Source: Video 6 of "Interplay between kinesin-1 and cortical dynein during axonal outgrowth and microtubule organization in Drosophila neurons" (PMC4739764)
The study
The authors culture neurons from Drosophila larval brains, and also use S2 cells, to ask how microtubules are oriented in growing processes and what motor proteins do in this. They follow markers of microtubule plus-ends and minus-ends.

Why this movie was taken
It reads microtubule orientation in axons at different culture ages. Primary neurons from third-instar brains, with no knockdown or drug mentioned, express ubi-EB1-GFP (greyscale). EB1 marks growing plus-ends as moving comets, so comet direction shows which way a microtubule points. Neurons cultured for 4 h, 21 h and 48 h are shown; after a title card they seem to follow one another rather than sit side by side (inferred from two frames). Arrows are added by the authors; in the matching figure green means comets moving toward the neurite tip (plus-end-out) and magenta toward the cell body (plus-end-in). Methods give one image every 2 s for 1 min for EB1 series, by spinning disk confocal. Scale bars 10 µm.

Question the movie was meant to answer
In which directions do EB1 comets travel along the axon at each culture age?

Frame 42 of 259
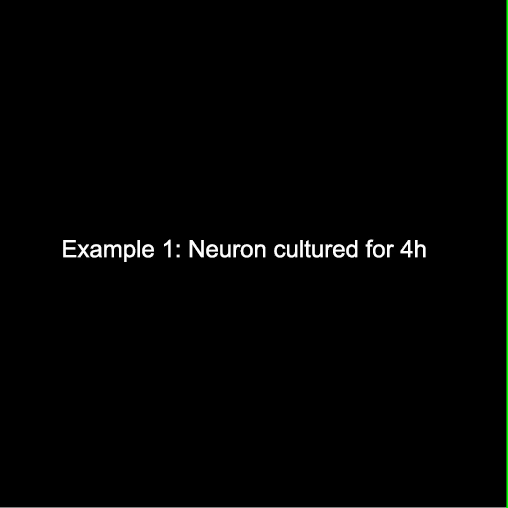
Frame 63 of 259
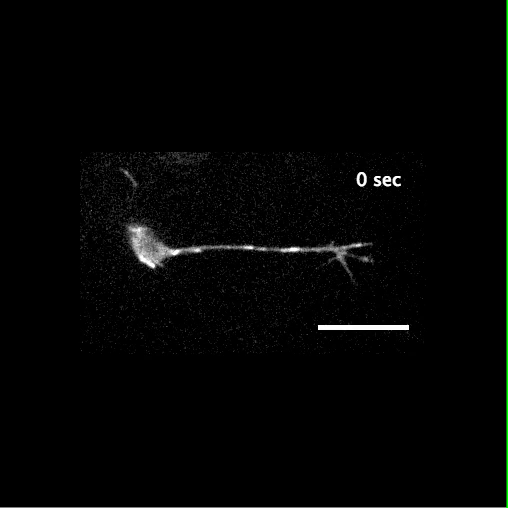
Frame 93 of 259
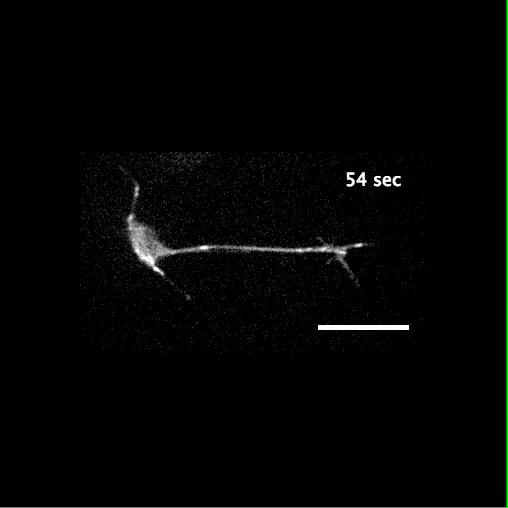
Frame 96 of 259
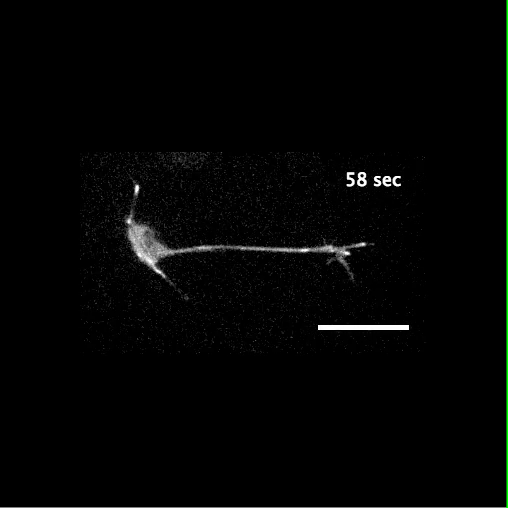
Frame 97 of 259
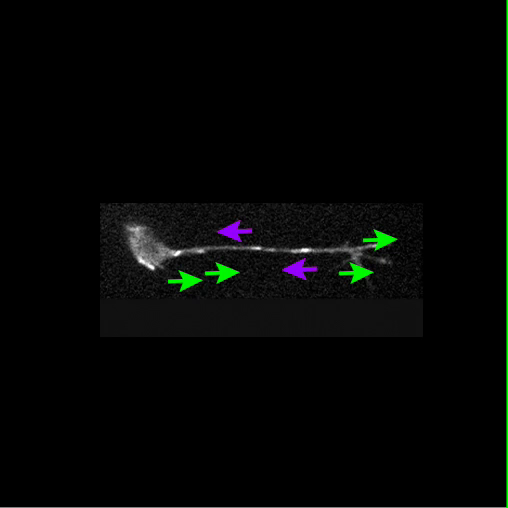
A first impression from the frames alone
Shaft comets at 4 h seem faster in both directions than comets in thin processes or in older axons. Frames: the long tipward shaft comet covers about 10 µm in 54 s (about 0.19 µm/s), and the inward comet about 4 µm in 22 s (about 0.17 µm/s). Comets in the 4 h cell-body process and growth-cone process, and those followed at 21 h and 48 h, move at about 0.11–0.12 µm/s. Established: EB1 speed is growth plus any transport of the microtubule itself. Inference: young shaft microtubules may be moving as they grow. Kinesin-1 pushing a minus-end-out microtubule outward should slow its inward comet, so a fast inward comet better fits transport toward the cell body, as proposed for cortical dynein. Faster polymerisation inside the bundle would also explain both directions. The two comets overlap near 10 s, so track identity and speed there are less secure.

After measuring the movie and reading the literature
Young axon comets not shown to be faster
Some growing microtubule ends in the one 4-hour axon are quick, but when all readable ones are counted their average speed is not clearly higher than in its thin processes or in the two older neurons.

EB1 comets mark growing microtubule ends. The first reader saw one outward and one inward comet in a 4 h axon shaft moving faster than comets elsewhere and suggested microtubule transport, perhaps by dynein. The test that would settle this, a lattice mark beneath the comets at 4 h with and without dynein, cannot be run here, and there is one neuron per age.

The two speeds reproduce. The outward feature averages 0.176 µm/s. The inward comet averages 0.177 over 22 s and is fast both before and after the crossing, correcting my earlier statement. The outward feature, however, overlaps the inward one, jumps forward at 32-34 s and splits by 50 s; between these events its front moves at 0.125-0.148 µm/s. It is probably a train of comets, though that is inferred.

The wider contrast is not established. Counting the feature whole and keeping the inward comet, the shaft mean is 0.142 µm/s (n=9) against 0.167 in the same neuron's thin processes (n=8), 0.137 at 21 h (n=13) and 0.116 at 48 h (n=17). The shaft exceeds the pooled older tracks by 0.017, 95% interval -0.019 to +0.051. Restricting to tracks of at least 10 s gives 0.130 or 0.128 against 0.145, 0.123 and 0.118. Only 1 of 3 inward shaft comets is fast.

Some measurements lean the other way. Tracks of at least 0.17 µm/s number 5 of 9 in the shaft and 3 of 8 in thin processes, but 2 of 13 and 2 of 17 at the older ages, and the automatic outward mean along the 4 h shaft-and-tip line is 0.163 (p=0.11 against older outward tracks). The cut-off was chosen after looking. If real, the excess spans the young neuron and does not single out its shaft.

Dynein gains no specific support. In two dynein-depleted 48 h axons, inward comets average 0.085 (n=5) and 0.116 µm/s (n=10), up to 0.168. Being older, they cannot rule dynein out at 4 h. Video 1 shows tubulin sliding in young neurons, at roughly 0.02-0.07 µm/s from author arrowheads, so transport could contribute.

The source prints kymographs of these neurons (Fig 2A) but plots direction only; Figs 1-4 and both Fig 2 supplements were viewed. The nearest paper, PMC9550224, finds axonal growth velocity largely independent of orientation and position, but different at dendritic tips. Nothing new is established.

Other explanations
1) Dynein carries growing microtubules (about 10%). For: one inward comet at 0.177; author arrowheads on tubulin in Video 1 imply about 0.02 µm/s on the axon side and up to about 0.07 for one 60 s stretch on the other, large enough to matter. Against: 2 of 3 inward comets are not fast; DHC-depleted 48 h axons still have inward comets up to 0.168. That is not a 4 h test, knockdown may be incomplete, and the 4 h maximum is not matched. Cause untested: no lattice marker.
2) Faster polymerisation in the young neuron generally, not its shaft only (about 15%). For: fast tracks in shaft (5 of 9) and thin processes (3 of 8) at 4 h, against 4 of 30 older. Against: means and rank tests not separated; single neuron per age. This would contradict the claimed shaft/process contrast.
3) Drift or timing error (about 2%). Against: drift would not speed opposite directions together; repeats match the stamps.
4) Other, including brief kinesin-driven sliding (about 3%).

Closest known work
NEAREST: PMC9550224 (opened). EB1-GFP in primary Drosophila axons: growth velocity largely independent of orientation and position, about 5 µm/min (0.083 µm/s). It compares orientation at 4 and 24 h; I found no velocity-by-age comparison in the passages read. It reports a significant velocity difference between axonal and dendritic tips (direction not established by me), so compartment differences do exist in these neurons. Same: system, marker, direction comparison. Differs: my speeds are higher, and it covers hundreds of axons.
PMC8284659 (opened): loss of Eb1, Msps or Tau lowers comet velocity in Drosophila axons, so polymerisation factors can set speed.
PMC4739764 (opened): source, directions and sliding model.
PMC7021487 (not opened): abstract on control of microtubule sliding.
Left as new: nothing established; an age effect on comet speed remains an open question.

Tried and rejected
Scale and repeated frames; ridge fits; automatic tracking with synthetic control; front/back tracking; DHC-depleted axons; Video 1 arrowheads; reanalysis with the inward comet restored, outward feature divided or not, and window width varied. Withdrawn: (a) inward comet 'quick only before the crossing' and the 0.072 fit, which joined two traces; (b) the a check shaft list as a fair sample, since it omitted that comet; (c) 'automatic tracker gives no clear difference' without its numbers, now given.

